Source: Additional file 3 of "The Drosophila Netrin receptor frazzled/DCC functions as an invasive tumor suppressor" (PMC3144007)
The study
The authors make clones of cells lacking frazzled (fra), the Drosophila homologue of the Netrin receptor DCC, in the developing eye-antennal disc of the larva, and ask how the mutant cells behave compared with normal cells.

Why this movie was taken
It is a higher-magnification (200×) live view of one cell located just outside the ventral portion of the eye disc. Clones were made with the MARCM system; the cells are mutant for the null allele fra4, express the caspase inhibitor P35 to keep them from dying, and are marked by GFP (green). Unmarked cells and tissue are not visible. Third-instar larvae were dissected into saline under a coverslip and imaged live on a Zeiss LSM 710 laser scanning microscope. Single panel, one frame every 1.0 s for about 1 min (63 frames in the file). No clock or scale bar is visible in the frames supplied.

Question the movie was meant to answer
What do the shape and position of a GFP-marked fra mutant cell do over about a minute in live tissue?

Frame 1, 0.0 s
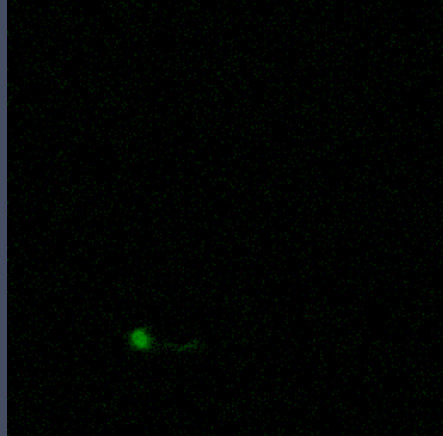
The eye-antennal disc is an epithelial sac whose cells are normally held in place by adherens junctions and a basal lamina. Frazzled, like its vertebrate homologue DCC, is a transmembrane Netrin receptor best known for steering axons and migrating cells through the actin cytoskeleton. DCC has also been proposed to act as a dependence receptor that promotes death when Netrin is absent. MARCM makes scattered fra-null cells in otherwise normal tissue and switches on GFP only in them. P35 blocks effector caspases, so cells that might otherwise be eliminated can survive and be watched. The experiment asks whether such a cell, already outside the ventral eye disc, stays put or changes shape and position.

At the start, this mutant cell has a compact, rounded body and appears to bear one thin, faint process, two to three body-widths long. The cell is therefore polarised rather than simply round, and no other marked cell is in view. The process is dim probably because it holds little GFP-filled volume or leaves the focal plane, which could also explain its weak link to the body. It might be a leading protrusion, a trailing tether or a neurite-like extension. One frame cannot distinguish these, nor show whether the cell is moving.

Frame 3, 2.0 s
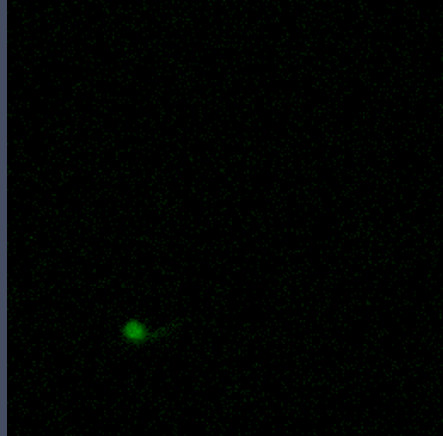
The mutant cell is mobile and its process swings with respect to the body. Within two seconds the body shifts by roughly half its own width, more across the direction of the process than away from it. The process fades almost completely at one second, then reappears joined to the body and angled differently. That continuity supports its being part of this cell. The fading more likely reflects the process leaving the focal plane than retraction and regrowth.

This is fast. Actin-driven crawling in other cells usually covers micrometres per minute, and rebuilding a protrusion this long normally takes longer than a second. The cell is therefore probably loosely held, with a flexible process that bends or turns with a rotating body. Whether the cell generates that force or saline flow and tissue movement push it is unresolved. Stage drift alone would not change the process's angle. Its displaced far end also argues against a taut, fixed tether.

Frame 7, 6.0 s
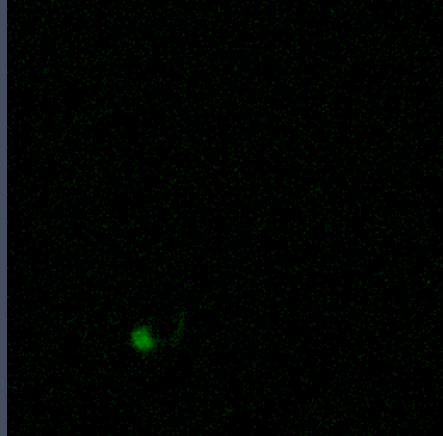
The mutant cell's process keeps flexing like a soft whip while its body jostles without steady progress. The process lies nearly straight and about three body-widths long at 3 s, cannot be seen at 4 s, then returns bent and by 6 s is hooked, its outer half turned sharply aside. Its length along the curve at 6 s is broadly similar to that at 3 s, so bending and tilting out of focus explain the change better than actin disassembly and regrowth.

The body shifts back and forth and ends about half its width away, almost exactly where it was at the start, so it has undone its earlier move. That is not persistent crawling. The changing curvature weakens the idea of a rigid process simply turning with the body, but the drive is still unclear: flow or contact could bend a passive process, or it could bend actively. The motion looks flagellum-like, although in Drosophila only chordotonal sensory neurons and sperm are known to have cilia or flagella with dynein motors (PMC8565470), and disc epithelial cells are not among them.

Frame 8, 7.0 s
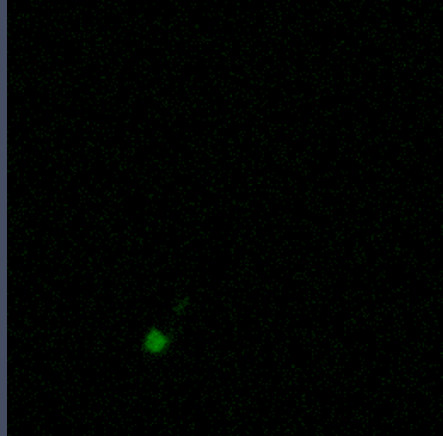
The mutant cell's process swings again and its hook opens out, while the body moves about half its width toward the process side in one second. The outer part of the process now points roughly away from the body instead of turning sharply aside. The inner part is almost invisible, so it has probably tilted out of focus; a break is less likely, since the link has faded and returned before.

The body and the far end of the process move in different directions, so uniform drift of the tissue cannot explain the change. The end stays just over two body-widths from the body, which gives no sign of the process shortening to reel the body in. A bending stroke could push or pull a loosely attached cell, but local flow could also shift the body and straighten a passive process. This step continues the recent net displacement toward the process side, but it is too brief to establish directed migration.

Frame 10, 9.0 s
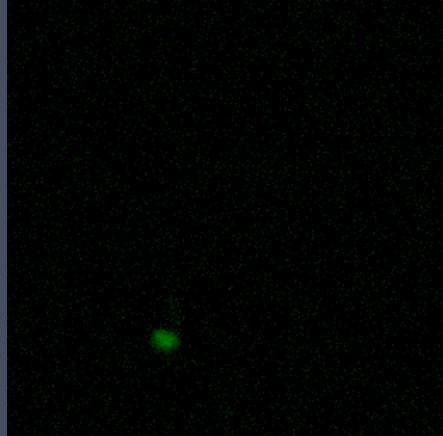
The mutant cell swings its process through a wide arc while the body moves the opposite way. At 8 s a faint link joins the body to the process again, which supports tilting out of focus rather than a break at 7 s. The outer part curves to one side at that moment. By 9 s the process bows near its base and its visible end has swept back by about one body-width, as the body shifts roughly a third of its width in the other direction.

A limp process merely lagging behind a pushed body would tend to leave its end in place, so this opposed movement hints at bending force within the process or rotation of the whole cell. Uneven flow could still do the same. The body also changes from a slightly pointed to a broader oval outline, through either turning or deformation. The process looks shorter at 9 s, but it is so faint that tilt is likelier than true retraction.

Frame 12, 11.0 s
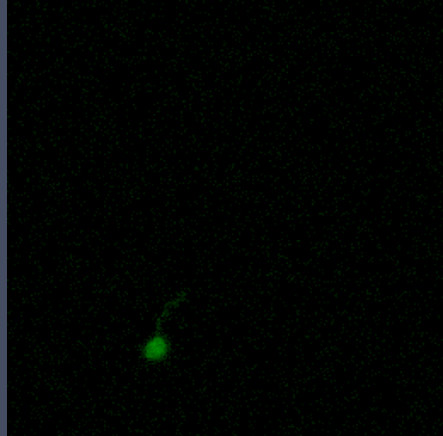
The mutant cell's process swings back into view at close to its earlier length while its body moves partly away from it and partly sideways. At 10 s only a short stretch, just over one body-width, is visible, clearly joined to the body. By 11 s a continuous process more than two body-widths long leaves the body nearly straight, then curves to one side. Such rapid recovery, with the body also brighter, supports the view that the shortening at 9 s was tilt out of focus rather than retraction.

The body moves about half its width over these two seconds, roughly undoing its advance since 7 s, so the earlier shift toward the process side was not sustained migration. In the last second the body and the visible end move apart sideways, again fitting active bending, cell rotation or uneven flow. The main bend, near the base at 9 s, now lies farther out. A bend could be travelling outward, but one frame per second is too sparse to tell that from separate strokes.

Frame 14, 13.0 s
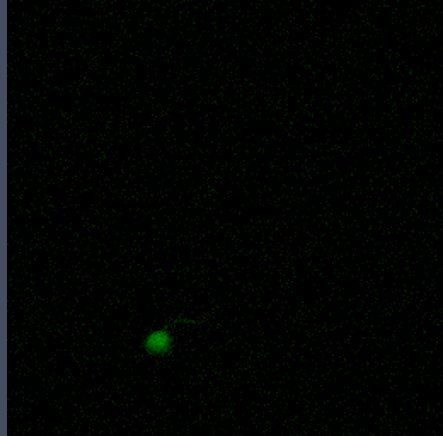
The mutant cell sweeps its process toward one side while its body first stays almost in place, so the process can move without the body being carried along. From 11 to 12 s the visible end travels about one body-width and the process looks broad and smeared, probably because it moved during the scan. Only in the next second does the body shift, by about a third of its width toward the process.

By 13 s the process turns sharply near its base, and its very faint outer part seems to curve back the other way. That double bend is hard to explain by a rigid process turning with the body, although the body's changing outline allows some rotation too. It fits active bending or a flexible process in uneven flow. The main bend now lies closer to the body than at 11 s, so these frames do not extend the possible outward-travelling bend; a new stroke may have begun. The process still spans about two body-widths, giving no clear sign of retraction.

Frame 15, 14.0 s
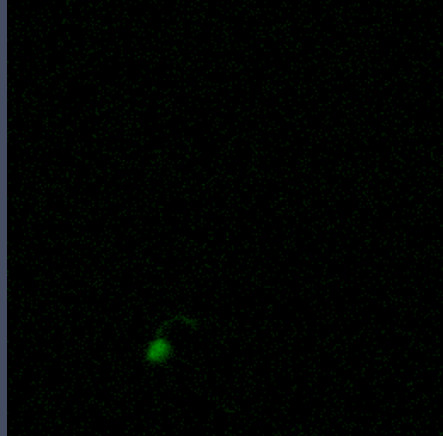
The mutant cell bends its process into a single smooth arch while its body backs away by about a third of its width. The arch now joins the body visibly and its outer part curls back toward the body's side. The double bend of 13 s is gone, and the visible end has swung in by roughly half a body-width. The length along the curve is still about two body-widths, so this is bending rather than retraction.

The strongest curvature, near the base at 13 s, now lies about midway along the process. As at 9 to 11 s, this would fit a bend travelling outward, but two samples a second apart cannot show it is the same bend. The middle of the process barely moves while the body is displaced, which argues against uniform drift. Active bending pushing a loosely held cell is plausible. Uneven flow, or rotation suggested by the body's change from round to a tilted oval, remains possible.

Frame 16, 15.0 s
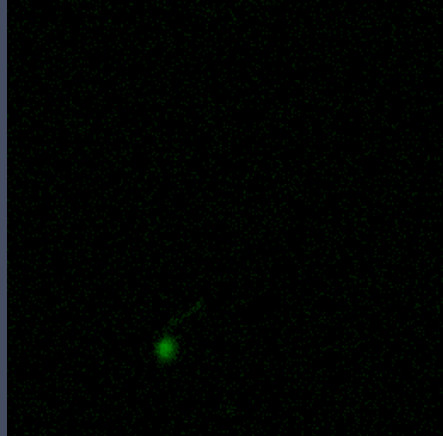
The mutant cell unbends its process within one second, with the arch of 14 s giving way to a nearly straight shaft bent only slightly near its base. The visible end swings outward by about one body-width, while the length along the process stays just over two body-widths. The process has therefore unfolded rather than grown, too quickly to need actin assembly.

The body moves sideways by about a third of its width, toward the side where the arch had curled. The process shares much of that sideways shift, so drift or flow may have carried the whole cell, but neither as a uniform movement could open the arch. The midway bend could have run off the end as a travelling wave, or an elastic process could have sprung straight once the force bending it eased. The weak bend near the base might be the start of another stroke, but one frame cannot show that. Repeated bending and straightening still fits active beating, without excluding uneven flow.

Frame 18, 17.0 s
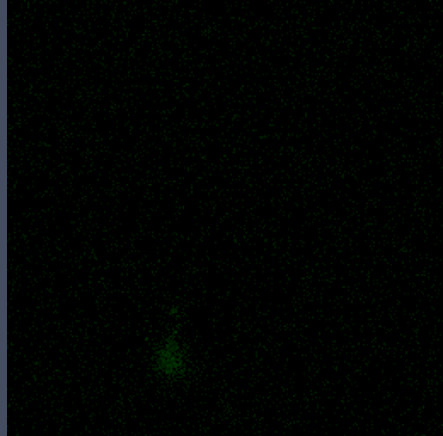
The mutant cell is now moving in depth as well as sideways, while its process keeps swinging. The body grows dimmer and broader at 16 s and more so at 17 s, as expected if it is leaving the focal plane. GFP leaking from a ruptured cell could also dim it, but the shape is still coherent, and recovery of a sharp, bright body would settle the point. The broadening therefore should not be read as swelling.

At 16 s the process seems kinked or forked near its far end, which may be a tight hook or two positions caught during one scan rather than a true branch. By 17 s only a faint, broken line rises from a pear-shaped body, and its visible end has swept sideways by about one body-width. The body shifts by less than half its width each second, first sideways, then away from the process. Such three-dimensional motion suggests a loosely held cell, driven by its own bending or by flow.

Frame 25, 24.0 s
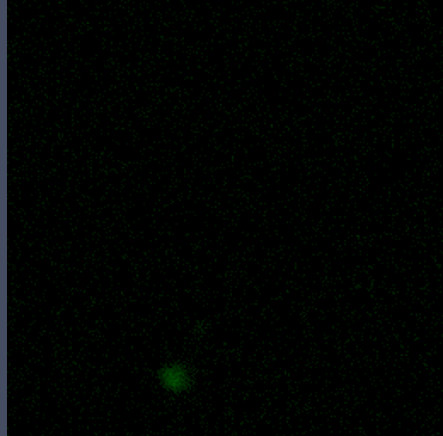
The mutant cell rocks out of the focal plane and largely back, intact, which settles the question left at 17 s: GFP leaking from a ruptured cell could not return, yet the body is compact again and regaining brightness by 24 s. After a partial recovery at 18 s the body fades to a broad haze from 19 to 22 s, then sharpens over about two seconds.

Body and process do not fade together. At 19 s the process is crisp while the body is blurred, and at 24 s the body is coming into focus while only a faint patch near the process end remains. The cell therefore probably tilts or bends in depth rather than simply sinking.

The process also goes from gently curved at 18 s to sharply hooked at 19 s, then extends again, about two body-widths long, by 23 s, so its length is retained. The body ends close to one width farther from the process side, and now lies more than two body-widths from where it began. Small back-and-forth steps have therefore added up to real travel. The cell looks loosely held rather than fixed in place; active beating and flow both remain possible.

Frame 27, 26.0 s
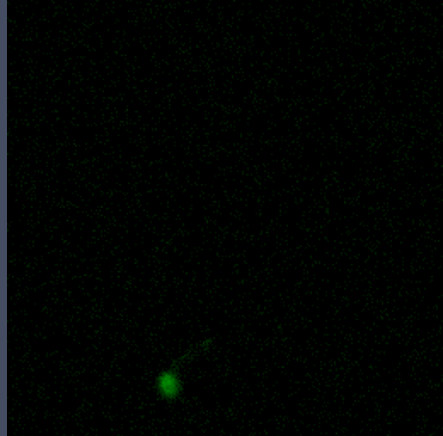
The mutant cell settles back into the focal plane with body and process now in focus together, which supports tilting rather than loss of the process. The process cannot be seen at 25 s, then by 26 s it leaves the body continuously, bending slightly near its base and running almost straight for about two body-widths. Its usual length returns within a second, too fast for regrowth by actin assembly.

The body tightens from a broader, dimmer disc to a small, bright oval, about as bright as it was before it tilted. Its GFP has therefore neither leaked nor bleached appreciably, and the narrowing need not be contraction. The process leaves near one end of the oval, though at an angle to its long axis, so one frame does not show that the body has a fixed long axis.

The body moves back by under half its width, first away from the process, then sideways. Recoil from a bending process could do this, as could flow, and two small steps do not show directed migration.

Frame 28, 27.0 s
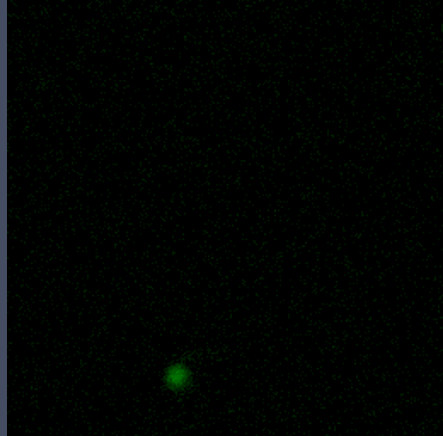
The mutant cell moves toward its process side while the process swings sideways and starts to leave the focal plane again. The body advances about half its width in one second, reversing the backing away seen before 26 s, so over these last seconds it is jostling around one place rather than migrating steadily.

The process, nearly straight at 26 s, now leaves the body as a very faint arch bending to one side. Its barely visible outer part still seems to reach about two body-widths, so bending and tilting explain the change better than retraction. Its end moves roughly across the body's path, which uniform drift cannot produce; active bending, rotation of the cell or uneven flow could.

The body also goes from a bright oval to a dimmer, slightly broader, rounder outline, probably through defocus and turning rather than swelling. The oval lasted only briefly, as expected if the cell is turning.

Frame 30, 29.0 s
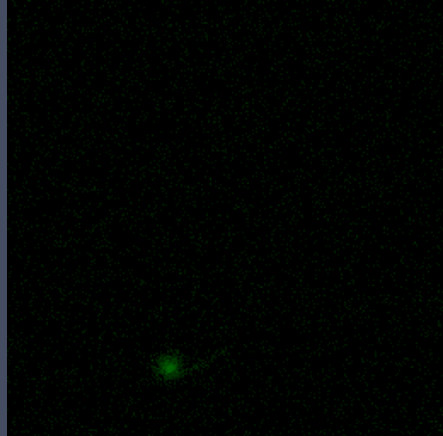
The mutant cell's process shows its best sign yet of a bend travelling outward. At 27 s it arches away from the body with the main bend near its base. At 28 s a similar bend lies about midway or beyond, with a faint opposite bend closer to the body. By 29 s the process curves gently in that opposite sense, still about two body-widths long. Alternating bends moving outward would fit active, flagellum-like beating, although sampling once a second cannot prove they are the same bends, and uneven flow could still flex the process.

The process's root also shifts around the body, so the cell has probably rotated or the base has hinged. The body moves about a third of its width away from the process, then a similar distance sideways, while the visible end stays almost in place. That could be passive lag or brief contact. The body sharpens into an oval at 28 s and blurs by 29 s, so it is still moving in depth, without steady migration.

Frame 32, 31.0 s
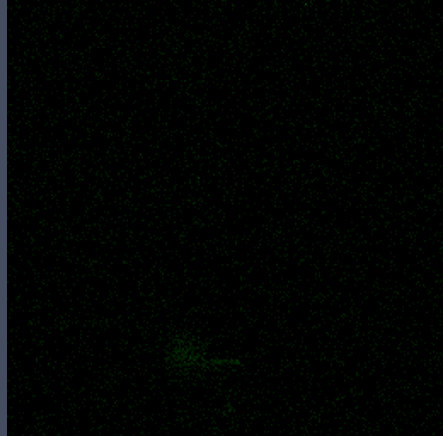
The mutant cell tilts its body out of focus again while its process stays comparatively sharp, so the two lie at different depths. In one second the compact body becomes a broad, dim haze, and it stays that way at 31 s. The loss of focus is abrupt, and the earlier full recovery makes swelling or rupture unlikely.

The process at 30 s runs along one edge of the body with its tip turned up in a short hook. By 31 s it is nearly straight. Only about one body-width shows clearly beyond the haze, but its tip reaches almost as far from the body's centre as at 29 s, giving no clear sign of retraction.

Between 29 and 30 s body and tip move about half a body-width in opposite directions, as expected from bending or rotation. In the next second both shift toward the process side, the tip farther, probably partly because the hook opens. That shared step could be a push from the process or passive drift, and it is too short to show migration.

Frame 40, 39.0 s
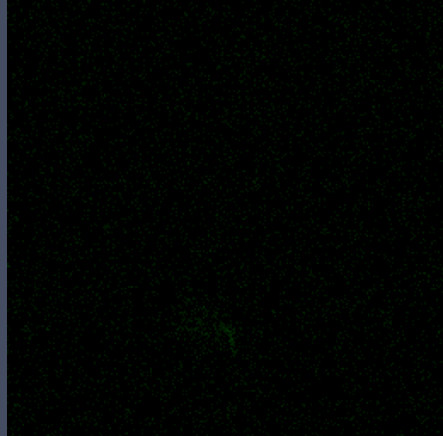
The mutant cell repeatedly bends and straightens its process while travelling about one and a half to two body-widths, mostly across the direction the process pointed at 31 s but also toward the process side. The move is uneven, with a partial reversal at 35 s, but it is the largest net shift since 31 s or before, and it carries the cell to about three body-widths from where it began. That is real displacement, though not yet evidence of directed migration.

The process is bent sharply aside at 34 s, is nearly straight at 35 s, bends again by 36 s and shows a similar arch at 39 s. A recurring bend to the same side fits cyclic active beating better than random buffeting, although oscillating flow or elastic recoil could repeat it too, and one-second sampling cannot give the beat rate.

The body stays hazy until 35 s, sharpens partly at 36 s and is very dim by 39 s, so the cell keeps rocking in depth. At 38 s no separate process shows, only a brighter streak within the body, probably the process lying over it or foreshortened. It reappears within a second, which argues against retraction.

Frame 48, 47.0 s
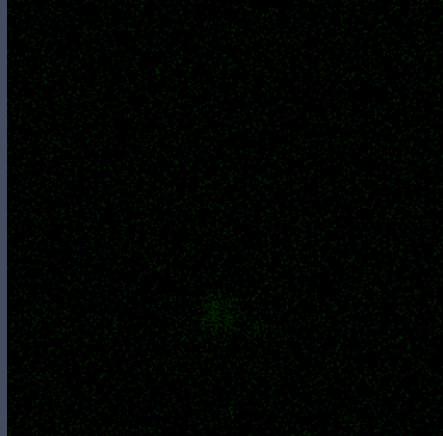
The mutant cell keeps flexing its process and makes its deepest excursion yet out of the focal plane. At 46 s both body and process nearly vanish, but a broad, hazy body is back by 47 s. Bleaching, GFP leakage or death could not reverse in a second. A faint fixed spot near the cell stays visible at 46 s, so the focal plane itself had not shifted; the whole cell has probably bobbed in depth, whereas earlier it mostly tilted.

The process is a short streak beside the body at 40 s, a small arch at 42 s and a short streak again at 43 s. By 44 s its outer part lies well clear of the body, with a faint gap between them. Such rapid return of reach fits bending and foreshortening rather than retraction and regrowth. At 47 s only a doubtful patch marks it.

The body never comes into sharp focus. It wanders back and forth and ends roughly half its hazy width toward the process side, now about four compact body-widths from where it began. The cell is loosely held and displaced by many small, often reversing steps; repeated flexing still fits active beating, though flow could contribute.

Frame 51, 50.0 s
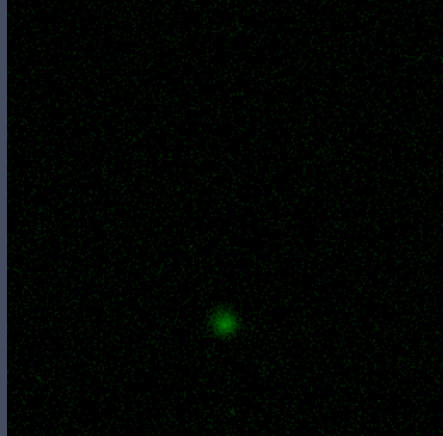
The mutant cell climbs or sinks back into the focal plane intact over about three seconds, confirming that its near-disappearance at 46 s was a bob in depth. The GFP-filled body sharpens from a faint haze at 47 s to a compact, bright disc at 50 s, with no sign of rupture or fragmentation, so the narrowing is refocusing rather than contraction.

The doubtful patch at 47 s was probably the process: a tapering haze occupies that place at 48 s, and a short stub joins it to the body at 49 s. The stub reaches only about one body-width and is gone by 50 s, so the process probably points steeply in depth or lies behind the body; retraction cannot be excluded until its full length returns.

The body first shifts by about half its compact width toward the stub's side, then turns mostly across it, and ends about half a width from where it was at 47 s. With no bend resolved, these seconds add nothing for active beating over flow, but show a loosely held cell whose main movement is in depth.

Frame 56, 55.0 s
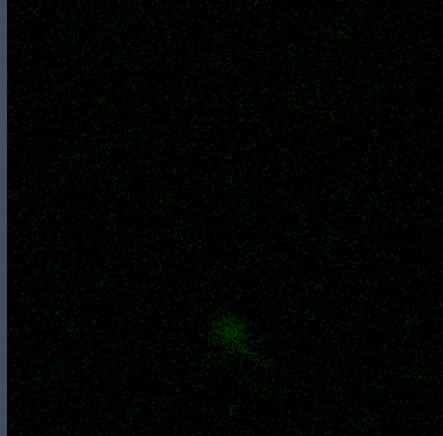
The mutant cell swings its process back into view while its body wanders by only about half its width, answering the question left at 50 s: the process was tilted or hidden, not retracted. A faint patch beside the body at 51 s becomes a short arch at 52 s. At 53 s only its probable outer end shows, and by 54 s the process runs continuously for about two body-widths. Its usual length within four seconds again favours bending and tilting over regrowth.

From 51 to 54 s the process seems to sweep the same way around the body by roughly 40 to 50 degrees, fast at first, then slowing. This looks like one slow stroke or a turn of the cell; uneven flow could also do it. No travelling bend is resolved.

The body dims at 51 s, recovers, then blurs again at 55 s as it moves more than a third of its width toward the process. The visible tip barely moves, so that step is not uniform drift. It could be brief anchoring or passive lag, but with so little net travel in these seconds it is not directed migration.

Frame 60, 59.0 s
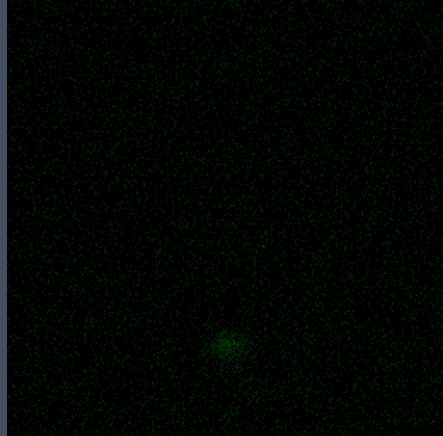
The mutant cell bends its process again, then tilts it out of view without making sustained progress. The outer part, nearly straight at 55 s, turns sharply aside by 56 s. At 57 s the process is still arched, but its tip has swung partly back outward. A faint spot nearby stays put over these two seconds, so stage movement is an unlikely cause of the swing. The body also moves little, which favours bending in the process over rotation of the whole cell; active beating or local flow could supply the force.

At 57 s the body is a broad, dim haze while the outer process is clearer, so the two again lie at different depths. By 58 s the body is somewhat more compact and the process has lost its outline. At 58 and 59 s only a very faint, diffuse smear is left on the side where it lay, as expected of a process out of focus, so tilting is likelier than retraction, although only its return would show that. The body ends nearly half its hazy width toward the side the process had bent, too small a move to show directed migration.

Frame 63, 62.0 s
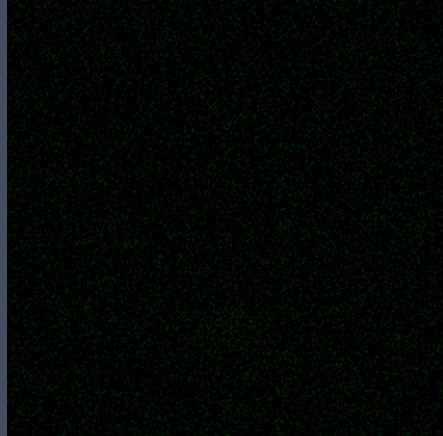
The mutant cell leaves the focal plane, and the movie ends before it can return. Its GFP-filled body dims sharply between 59 and 60 s, spreads into a broader, weaker haze by 61 s, and is barely above background at 62 s. Dimming together with broadening fits a change in depth better than bleaching, which would dim the body without spreading it. A nearby fixed spot, which had stayed visible when the cell vanished at 46 s, fades from 58 s and is lost by 61 s, while background rises across the whole field. The focal plane or the preparation may therefore have shifted, so this last loss cannot be credited to the cell alone. Rupture and GFP leakage are less likely given its earlier recoveries, but cannot be excluded here.

The centre of the haze moves perhaps half its width, though its edge is too poorly defined to measure well. The process never returns in focus, so its loss at 58 s remains unresolved, with tilting still likelier than retraction.

Over the minute the cell repeatedly bent its process, rocked and bobbed, and small reversing steps carried it about four to five compact body-widths net, mostly toward the side the process first pointed; little of that net shift was added after about 50 s. Active, flagellum-like beating remains plausible, but flow was not excluded. Without normal cells for comparison, the behaviour cannot be attributed to losing Frazzled.

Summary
Disc cells are normally held by junctions and basal lamina, but this GFP-marked fra mutant cell, protected by P35, is loosely held and moves in three dimensions. It begins as a rounded body with one thin process two to three body-widths long (0 s). The process repeatedly bends, sweeps and straightens (2–15 s; curved at 11 s), keeping roughly its length when in focus, so flexing explains the changes better than actin regrowth. A bend may travel outward at 27–29 s. Body and process often lie at different depths (19, 31 and 39 s), showing tilt. At 46 s the whole cell bobs out of focus and returns by 50 s, while a fixed spot nearby stays visible. It fades again at 60–62 s, but the spot fades too, so a shift of focus or preparation may contribute there.

Small, often reversing steps, typically under half a body-width per second, add up to about four to five compact body-widths net by 62 s. Most of this is toward the side the process first pointed and is complete by about 50 s, with a sideways detour of about two widths out by 24–26 s and back by about 33 s.

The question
The movie answers this partly. Shape: the process clearly bends within seconds (0, 11, 14, 15 and 39 s). The body's apparent broadening is mostly defocus, so true body deformation is not established. Position: the cell jostles each second, moves in depth and is displaced several body-widths over the minute (0, 24, 39 and 62 s; the last position is approximate, from a faint haze). Sideways stage movement is unlikely, because the faint spot near the cell keeps its place from 0 to 57 s. In the companion lower-magnification movie the marked clone in the disc stays still while two marked cells outside it move, so drift of the whole disc is not the likely cause either. Both of those cells drift to the same side, however, so shared flow remains possible alongside self-propulsion. Without normal or P35-only cells, the movie cannot show that losing Frazzled causes this.

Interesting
1. The process bends in a flagellum-like way, with a possible outward-travelling wave at 27–29 s. It could be a motile, microtubule-based extension, which would be surprising: in Drosophila only chordotonal neurons and sperm are known to have cilia or flagella with dynein motors (PMC8565470). Flexing is certain; active beating is only plausible. Image at 50–100 frames per second, stain for acetylated tubulin and axonemal dynein, and compare with fixed or energy-depleted cells in the same saline.

2. The net shift favours one direction despite reversals. It could mean biased swimming, or slow flow carrying a detached cell. My confidence is high for displacement, low for propulsion. Track suspended inert beads and labelled tissue beside the cell, in volumes.

3. The cell looks free of its epithelium yet stays coherent. P35 may preserve a detached cell in an abnormal state; a marked cell of another lineage, or a fluorescent contaminant, is also possible. Trypanosomatid flagellates occur in flies and can spread through laboratory populations (PMC3639215), although bright signal in the GFP channel would then need explaining. My confidence is low. Check GFP spectrally, stain lineage, hemocyte and adhesion markers, screen the stock for parasites, and image P35-only and fra-rescued clones.

